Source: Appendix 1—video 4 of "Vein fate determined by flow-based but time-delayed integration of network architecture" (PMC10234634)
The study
The authors film vascular networks of the slime mold P. polycephalum during spontaneous reorganization, either whole or as close-ups of single veins. They measure vein radius and internal flow over time and ask how flow shear rate relates to changes in vein size.

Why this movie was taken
It is one of the close-up data sets and contains the vein indexed #D. The network grew between two agar layers and no treatment is described. Single-panel bright field, no fluorescent marker; particles naturally present in the cytoplasm serve to measure flow. Bursts of 5 frames (caption: 600 ms; the methods give typically 60 ms, so this is unsure) alternate with one long exposure of 2.5 s, which typically appears as a bright flash. Scale 0.25 µm per pixel in the original; the 720 x 720 file may be rescaled. The printed clock (h:m:s) runs from 0:00:00 to 0:59:56; many frames are repeats.

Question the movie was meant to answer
How do the radius of this vein and the flow inside it behave over about an hour, on short and long timescales?

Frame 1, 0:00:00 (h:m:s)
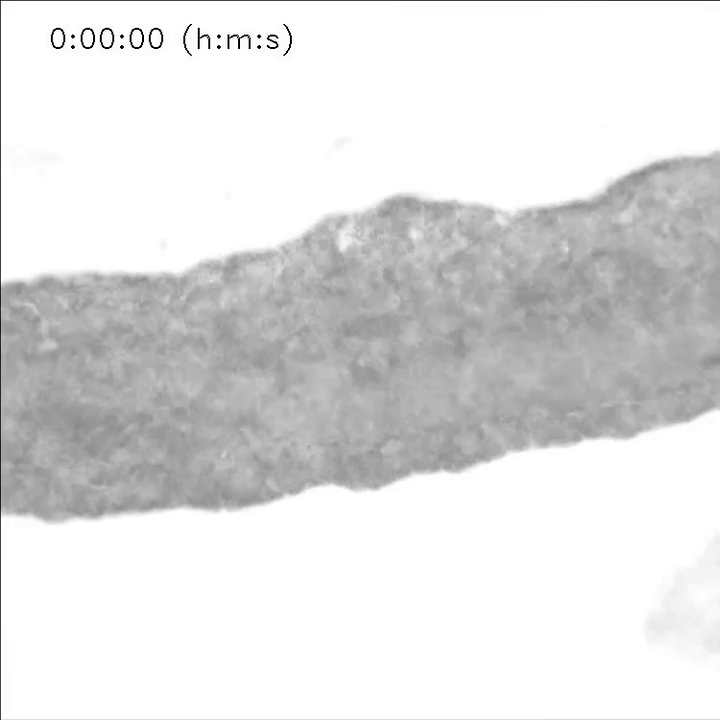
This vein is one tube of a single giant cell, a Physarum plasmodium in which many nuclei share one cytoplasm. From other work, its wall is a gel-like ectoplasm with a contractile actin-myosin cortex, surrounding fluid endoplasm that carries nuclei, organelles, nutrients and signals. The cortex contracts rhythmically, with a period of roughly one to two minutes. Contractions coordinated across the network squeeze the endoplasm back and forth, so a vein's flow depends on the whole network as well as its own pumping. Over tens of minutes the wall can also remodel, and the vein then widens or shrinks on average. The movie can therefore separate fast radius oscillations from slow drift and compare both with the shear that flow exerts on the wall.

At the start the vein is broad and full, a continuous tube with no constriction or break. Cytoplasm packed with granules absorbs and scatters light, so the vein stands out against the clear agar. Its margins are gently lobed, and a smoother, paler band inside the coarser lower margin is probably the fluid channel bordered by gelled wall, though the boundary is indistinct. One frame cannot reveal flow direction, contraction phase or whether the vein is growing or shrinking.

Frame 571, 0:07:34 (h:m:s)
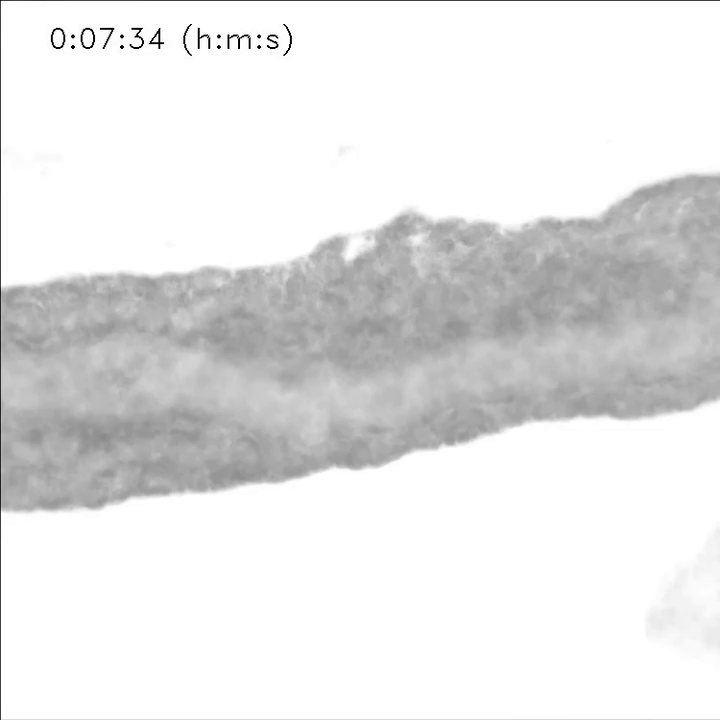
The vein is in a narrower phase of its pumping, with its actin-myosin cortex probably contracted and its margins drawn inward. It is roughly 5 to 18% narrower than at the start, depending on position. This is one phase of a regular rhythm: the vein is widest near 0:52, 2:54, 5:00 and 6:56 and narrowest near 2:08, 4:16, 6:04 and again just after this view, so it completes a cycle about every two minutes. A full swing changes its width by about 18 to 20%. The average width slips by only about 6%, which is small beside the pumping.

The paler band now forms a distinct, continuous lane between darker, coarser borders, and it runs off-centre with thicker ectoplasm on the upper side. It is probably the fluid channel, taking up about a quarter of the width, but it shows little sign of through-flow so far. Faint marks inside it stay in place for several seconds, almost as steadily as the granules of the wall. Endoplasm in the channel may be nearly still, or a layer of stationary gel above it may hide the flow. Gaps in the upper margin persist, as expected of a wall that deforms but does not stream. Flow direction remains unreadable.

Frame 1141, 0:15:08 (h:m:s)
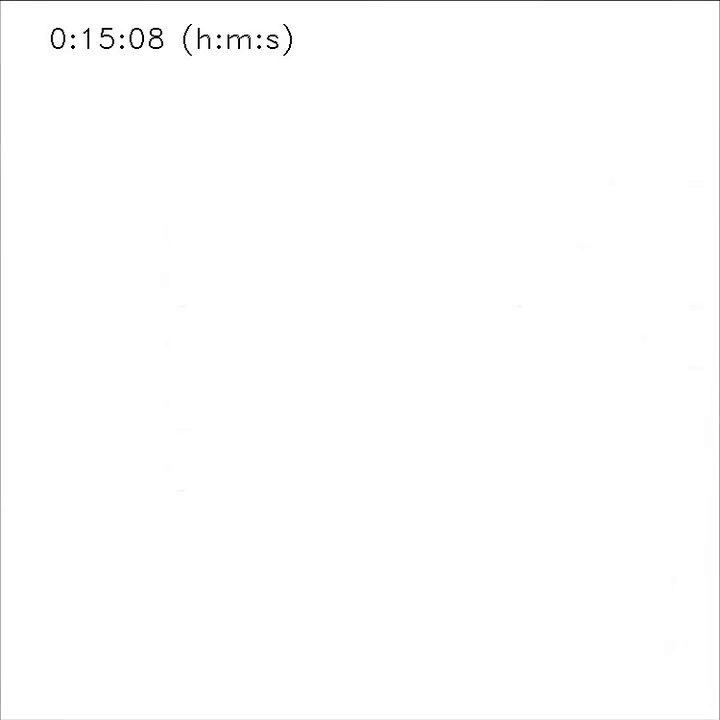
The vein keeps pumping with a cycle of roughly two minutes, while its channel starts to stream visibly and opens inside a tube that grows no wider. The cortex relaxes and contracts through wide phases near 8:32, 10:54 and 13:02 and narrow ones near 10:02, 12:16 and 14:12, each swing changing the width by about 15 to 20%.

Until about 10 minutes the lane stays pale but indistinct, and at 8:51 it nearly merges with the granular wall; its texture changes little from moment to moment. From about 11 minutes its granules are replaced within seconds, and by 14 minutes they turn over much faster than those of the wall, which stay in place. Endoplasm is therefore probably streaming through a channel that was nearly still, or covered by gel, before. By 13:58 the lane is smooth and more than half again as wide as at 7:34, rising from about a quarter to over 40% of the tube, with thinner ectoplasm on both sides. Streaming may be liquefying or carrying away the inner gel, or gel may have loosened first and let flow through; the two changes come too close together to order. The margin gaps persist.

The blank view at 15:08 is probably the long-exposure flash, not loss of the vein.

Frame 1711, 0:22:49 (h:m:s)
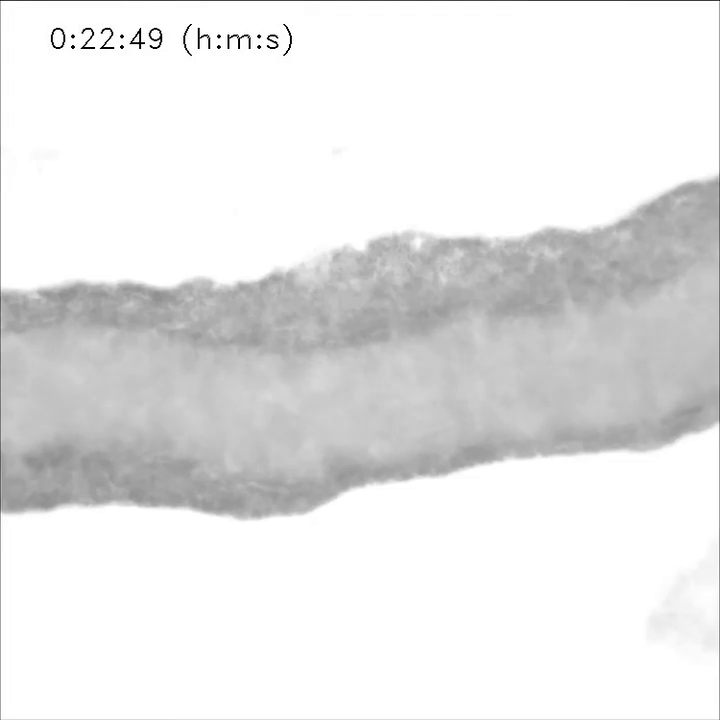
The vein goes on pumping around a fairly stable mean width while its fluid channel takes over more of the tube. Wide phases come near 15:22, 17:36, 19:36 and 21:40, with narrow ones between them, so the cortex keeps its roughly two-minute rhythm; each swing changes the width by about 15 to 20%.

These swings lie mostly in the granular borders. Between 16:25 and 17:42 the vein widens by about 15% at its thick-lower-walled end, while the smooth lane hardly widens. The ectoplasm may take up endoplasm and release it again, since in *Physarum* it is spongy and deformable, or its innermost layer may flow too slowly to look smooth. The channel's share therefore dips at each swelling.

Beneath this, the lane widens slowly, with a slight setback near 18 to 20 minutes. By 22:49 it holds about half the tube, against about 40% at 14 minutes, although the vein is hardly wider. Its granules keep being replaced within seconds while the wall's stay put, so endoplasm is probably streaming throughout, and the gel lining the channel is probably thinning. At 20:16 and again near 22:15 the lane carries a darker core between paler flanks, possibly granules concentrated midstream. The upper margin gaps persist.

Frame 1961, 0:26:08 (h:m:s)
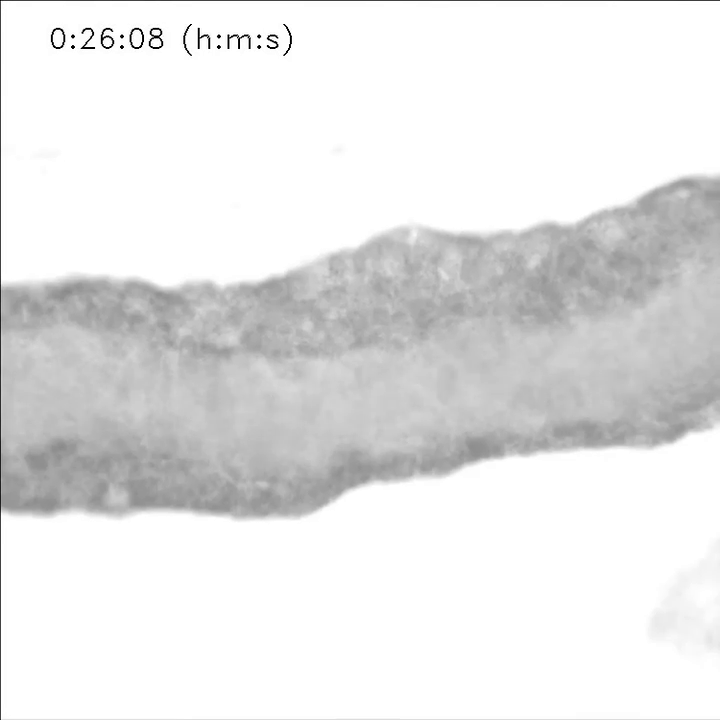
The cortex drives stronger and less regular pumping here, and the vein begins to reach widths it has not had before. At its thick-lower-walled end it swells about 14% by 23:22, narrows again by about 23:48, is already refilling at 24:25, reaches about 27% above its 22:49 width at 25:04, then falls back to within about 5% of it by 26:08. Two wide phases lie nearly two minutes apart, but one narrowing comes early, so the cycles here last from about 80 to 135 s. The wide phase near 25:16 exceeds all earlier ones, which could be one strong relaxation or the start of lasting widening. The lane darkens at both swellings, probably because the tube also deepens and absorbs more light.

The lane now follows the pumping to some extent: at this end it widens about 17% between 22:49 and 25:04 while the whole tube widens about 28%, so the granular walls take the larger part. Between narrow states the lane keeps about half the tube. A pale inclusion, perhaps a vacuole, emerges in the lower wall and keeps its place along the vein while the wall moves in and out, as expected of gelled ectoplasm. The upper gaps close abruptly between 23:22 and 23:28, as texture changes along the whole vein, so refocusing is likelier than wall filling. Lengthwise streaks from 23:28 to 25:36 suggest streaming, but not its direction.

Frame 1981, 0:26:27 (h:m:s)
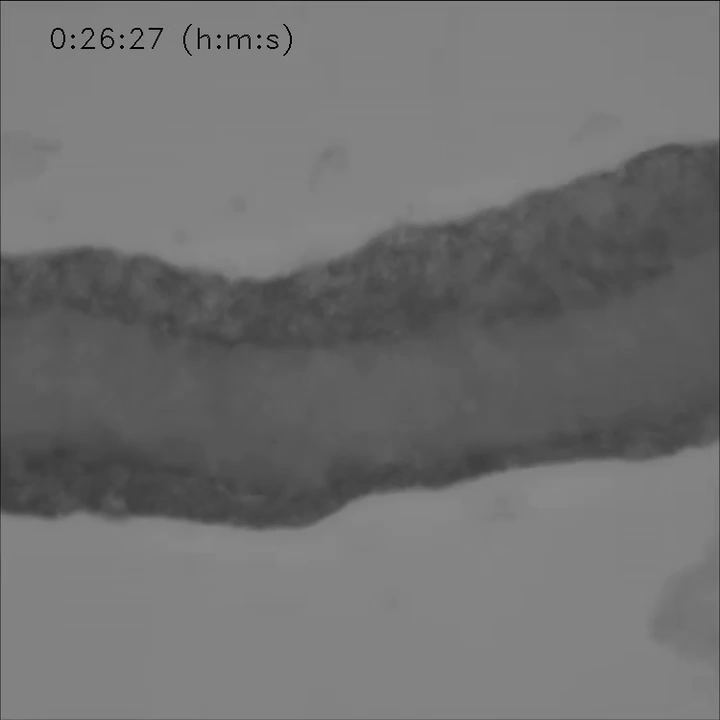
The vein is refilling as its cortex relaxes, probably taking in endoplasm pushed from elsewhere in the network. Within 19 s it widens about 14% at its thick-lower-walled end and about 20% near the opposite end, but only 3 to 6% between. Such uneven swelling suggests that wall stiffness or local contraction timing varies along the vein. The brighter exposure at 26:08 may have hidden thin edges, but structures inside the wall moved too, so the swelling is at least partly real.

The granular wall takes most of the added width at both ends, mainly on the upper side, while the fluid channel widens by only about 5%. Toward the upward-curving end the upper margin moves far outward but the channel's upper border stays nearly in place, so the spongy ectoplasm itself seems to swell, perhaps by taking up endoplasm. The pale inclusion and a small bright sliver in the lower wall shift slightly without sliding along the vein, as gel should. Refilling follows the narrow phase near 26:02, as expected from the pumping rhythm of about two minutes. The lane's smoothness suggests streaming, but its direction remains unknown.

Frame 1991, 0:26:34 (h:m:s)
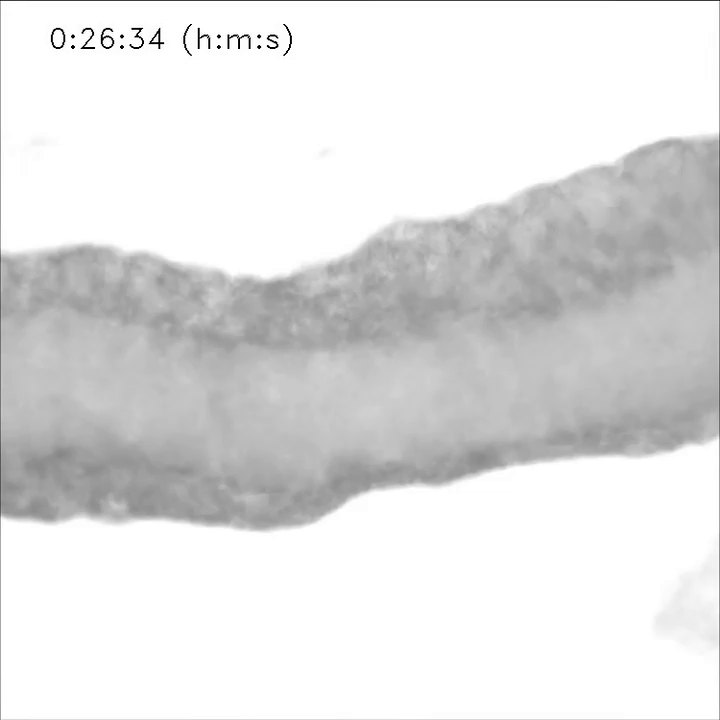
The vein is probably still refilling, but more slowly, as if nearing the end of this relaxation phase. In 7 s it widens only about 1 to 3% along most of its length, compared with up to 20% in places over the preceding 19 s. Most of the gain comes from small outward shifts of the upper margin and of the thick lower wall, and it is close to measurement error.

Overexposure should make a vein look thinner, yet it keeps its width in this bright frame, so the swelling since 26:08 was probably mostly real. The channel keeps nearly the same share of the tube.

Granular texture in the ectoplasm stays recognisable and in place, including the pale inclusion and sliver in the lower wall, while the lane remains smooth and cloudy. If this is the long exposure, that contrast fits a stationary gel around endoplasm that streams and averages out its granules. Flow direction and speed remain unreadable, and 7 s cannot reveal lasting growth.

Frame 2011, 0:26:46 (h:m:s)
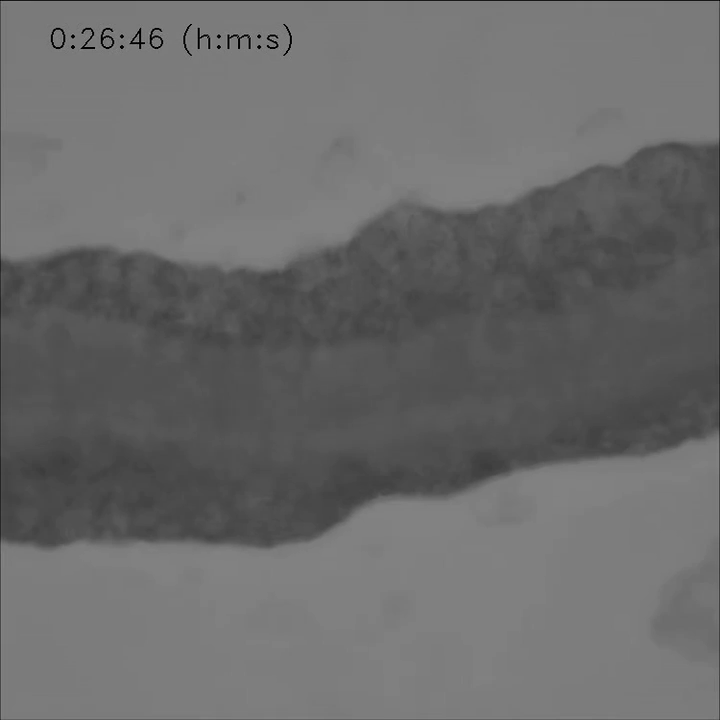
The vein is still filling, so my suggestion that this relaxation was almost over came too early. Between the two equally bright frames it widens a further 2 to 3% in 6 s, and by 26:46 it is about 7 to 12% wider than at 26:34 from its thick-lower-walled end to its middle. Overexposure may have trimmed the earlier edges, so I can't say that filling sped up, but at the thick-lower-walled end the lower margin bulges outward while the upper one dips slightly inward, which exposure alone would not do. The upward-curving end hardly changes, so local stiffness or contraction timing probably differs along the vein.

At the thick-lower-walled end the granular border takes most of the added width and the lane little, as if the spongy ectoplasm were taking up endoplasm. The lane also stands out less from its walls, perhaps because the tube has deepened or streaming has slowed, though the darker exposure leaves this open. The flow direction stays hidden.

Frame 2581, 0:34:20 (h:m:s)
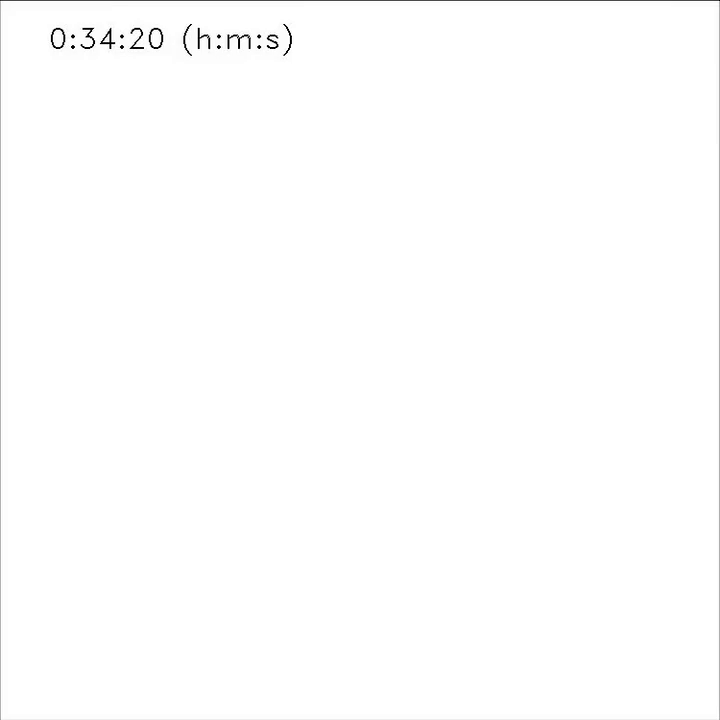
The vein is growing: each relaxation now leaves it wider than the last, while the cortex goes on pumping. It contracts after 26:46 to a narrow phase near 27:44, then swells near 28:36, 30:48 and 33:04, with narrow phases near 29:52 and 32:14 between. The wide phases climb by about 18% from 26:46 to 33:04, and each narrow phase also exceeds the one before, the last by about 13% over that at 27:44. Both limits of the pumping shift upward, so this is widening on top of the contractions, not one strong relaxation. Averaged over a cycle, the vein is now roughly 30% wider than at 22 minutes.

The fluid channel widens too. By 33:10 it is about 20% wider than at 26:46 where the lower wall is thickest, in step with the tube, and about 30% wider farther along, where it outpaces it. The ectoplasm does not thin clearly at the thick-lower-walled end, so the vein probably gains endoplasm and wall material together from elsewhere in the network. Granules in the lane keep turning over within seconds while wall texture stays in place, so streaming probably continues, in an unknown direction; at 29:20 a darker midstream core returns. Rounded pale inclusions, possibly vacuoles, become distinct in the upper wall. The blank view at 34:20 is probably the flash and hides the vein's current width.

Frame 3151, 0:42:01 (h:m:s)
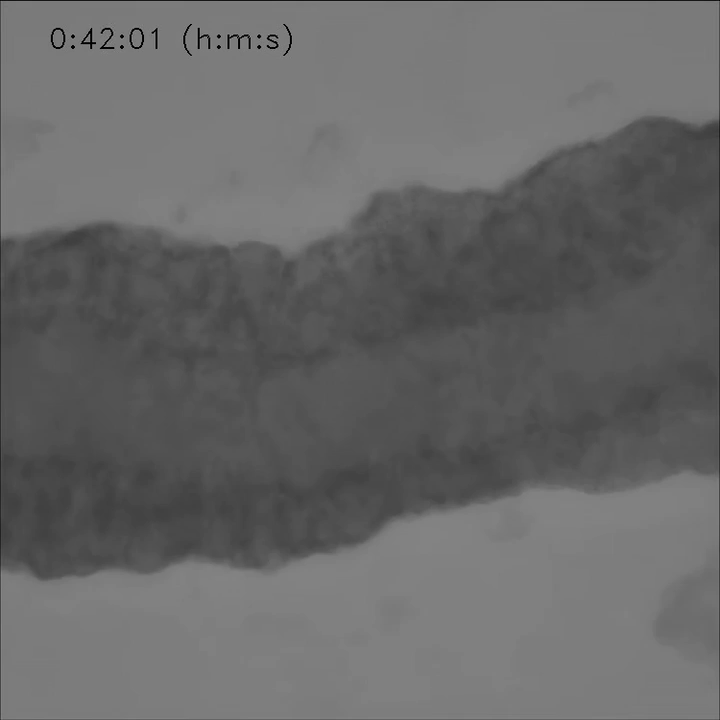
The vein has stopped growing and pumps around a new, wider mean, roughly a third above its early width. Wide phases near 35:26, 37:46 and 40:00 reach almost the same size, and narrow ones near 34:34, 36:54 and 39:16 are nearly equal, so the plateau is steady. The last narrow phase, near 41:24, is only slightly smaller. Each cycle takes about 135 s, a little longer than early on, and changes the width by about 13 to 15%. The upward-curving end was widest near 33 minutes, but the thick-lower-walled end and the middle reach their widest means only between about 38 and 40 minutes.

Inside this steady tube, the fluid channel is closing. At similar outer width the lane is about 20 to 25% narrower at 42:01 than at 35:37, with thicker granular borders, and the lower wall gains a paler outer fringe toward the upward-curving end. Endoplasm may be gelling onto or soaking into the ectoplasm. From about 40 minutes the lane's granules also change less between moments, so streaming is probably weakening; slower endoplasm could make the lane's edges look granular and exaggerate the narrowing. The flow direction remains unreadable.

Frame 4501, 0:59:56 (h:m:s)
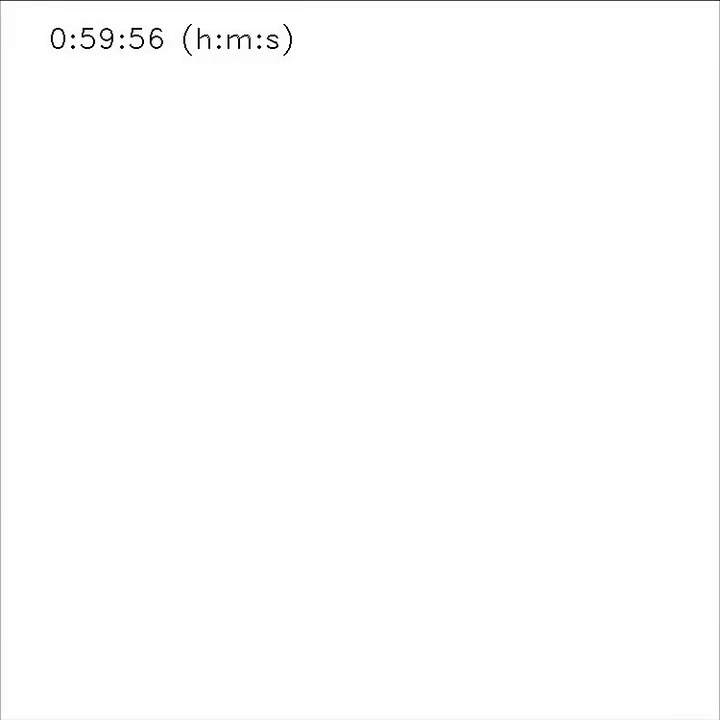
The vein now shrinks back, losing most of what it had gained, while the cortex keeps pumping about every two minutes. By 45:01 it is about 5 to 10% narrower than at 42:01, and later cycles show that this is not only a contraction phase: the wide phases fall steadily, by about 18% from 42:26 to 59:18, and the narrow ones by about 22% from 43:44 to 58:18. Averaged over a cycle, the vein ends close to its width at the beginning. Pumping becomes deeper relative to size, with swings of nearly a quarter of the width by the end.

The channel follows a different course. At the thick-lower-walled end the lane narrows to about half its 42:01 width by 50 minutes, when it fills only about a quarter of the tube, and its granules become almost as steady as those of the wall, so streaming has probably weakened. Endoplasm may be gelling onto the ectoplasm, although slower flow could also make the lane's edges look granular. After about 52 minutes the lane's granules turn over faster again and it reopens to more than a third of the tube by 59:30, even as the vein goes on shrinking. The channel's state therefore does not simply follow outer width. The main notch of the upper margin keeps its place, as gelled wall should.

The blank at 59:56 is probably the flash; the vein is still intact and pumping seconds before it.

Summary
This vein is a tube of one giant cell. From other work, an actin-myosin cortex contracts rhythmically (period about 100 s in PMC8782570) and drives cytoplasm through the network. Here the vein stayed continuous and pumped throughout, at roughly two minutes per cycle. Its cycle-averaged width stayed nearly level for about 22 minutes, rose by about a third to a plateau between 35 and 40 minutes, then fell back close to its starting value by the end.

Inside, a paler lane, probably the fluid channel, followed its own course. Its granules were almost as steady as the wall's for the first ten minutes, then turned over within seconds from about 11 to 14 minutes onward. The lane widened from about a quarter of the tube to about half by 22:49, and was broadest near 32 to 33 minutes. It narrowed to about a quarter of the tube by 50 minutes, its granules again becoming steadier, then partly reopened with faster turnover. The recurrent blank views are probably long-exposure flashes.

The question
On the short timescale, the radius oscillates with a period of about 120 to 135 s, and each swing changes the width by about 13 to 20%, nearly a quarter at the end. A shorter, irregular cycle appears near 23 to 24 minutes. On the long timescale, the vein grows and then shrinks: both the wide and narrow limits of the pumping rise between about 24 and 35 minutes and fall after 42 minutes. Flow is read only indirectly, from how fast lane granules are replaced. It is probably weak or hidden at first, stronger from about 14 to 40 minutes, weaker near 48 minutes and stronger again after 52. Speed, direction and shear were not measured, so a link between shear and radius is suggested by the order of events but not shown.

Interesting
1. The channel changes before the tube. Visible turnover and lane widening begin about ten minutes before the vein widens; the lane begins to narrow while the outer width still holds, and it reopens while the vein still shrinks. I am fairly sure of the order, less of the cause. Flow may drive wall remodelling after a delay, or both may respond to changes elsewhere in the network. Velocity profiles over the hour, and a clamp on a neighbouring vein to change flow, would test this.

2. Each pumping swing lies mostly in the granular wall, while the lane changes much less. Spongy ectoplasm may take up and release endoplasm, so outer radius may misjudge the radius that sets shear. I am fairly sure of the pattern. Particle tracking across the vein, with cross-sectional imaging, would separate stationary gel from slow flow.

3. The vein does not swell evenly. Between 26:08 and 26:27 both ends widen far more than the middle, and the upward-curving end reaches its widest mean several minutes before the rest. Local stiffness, agar adhesion or contraction timing could explain this. Width maps over time and local indentation would help choose.

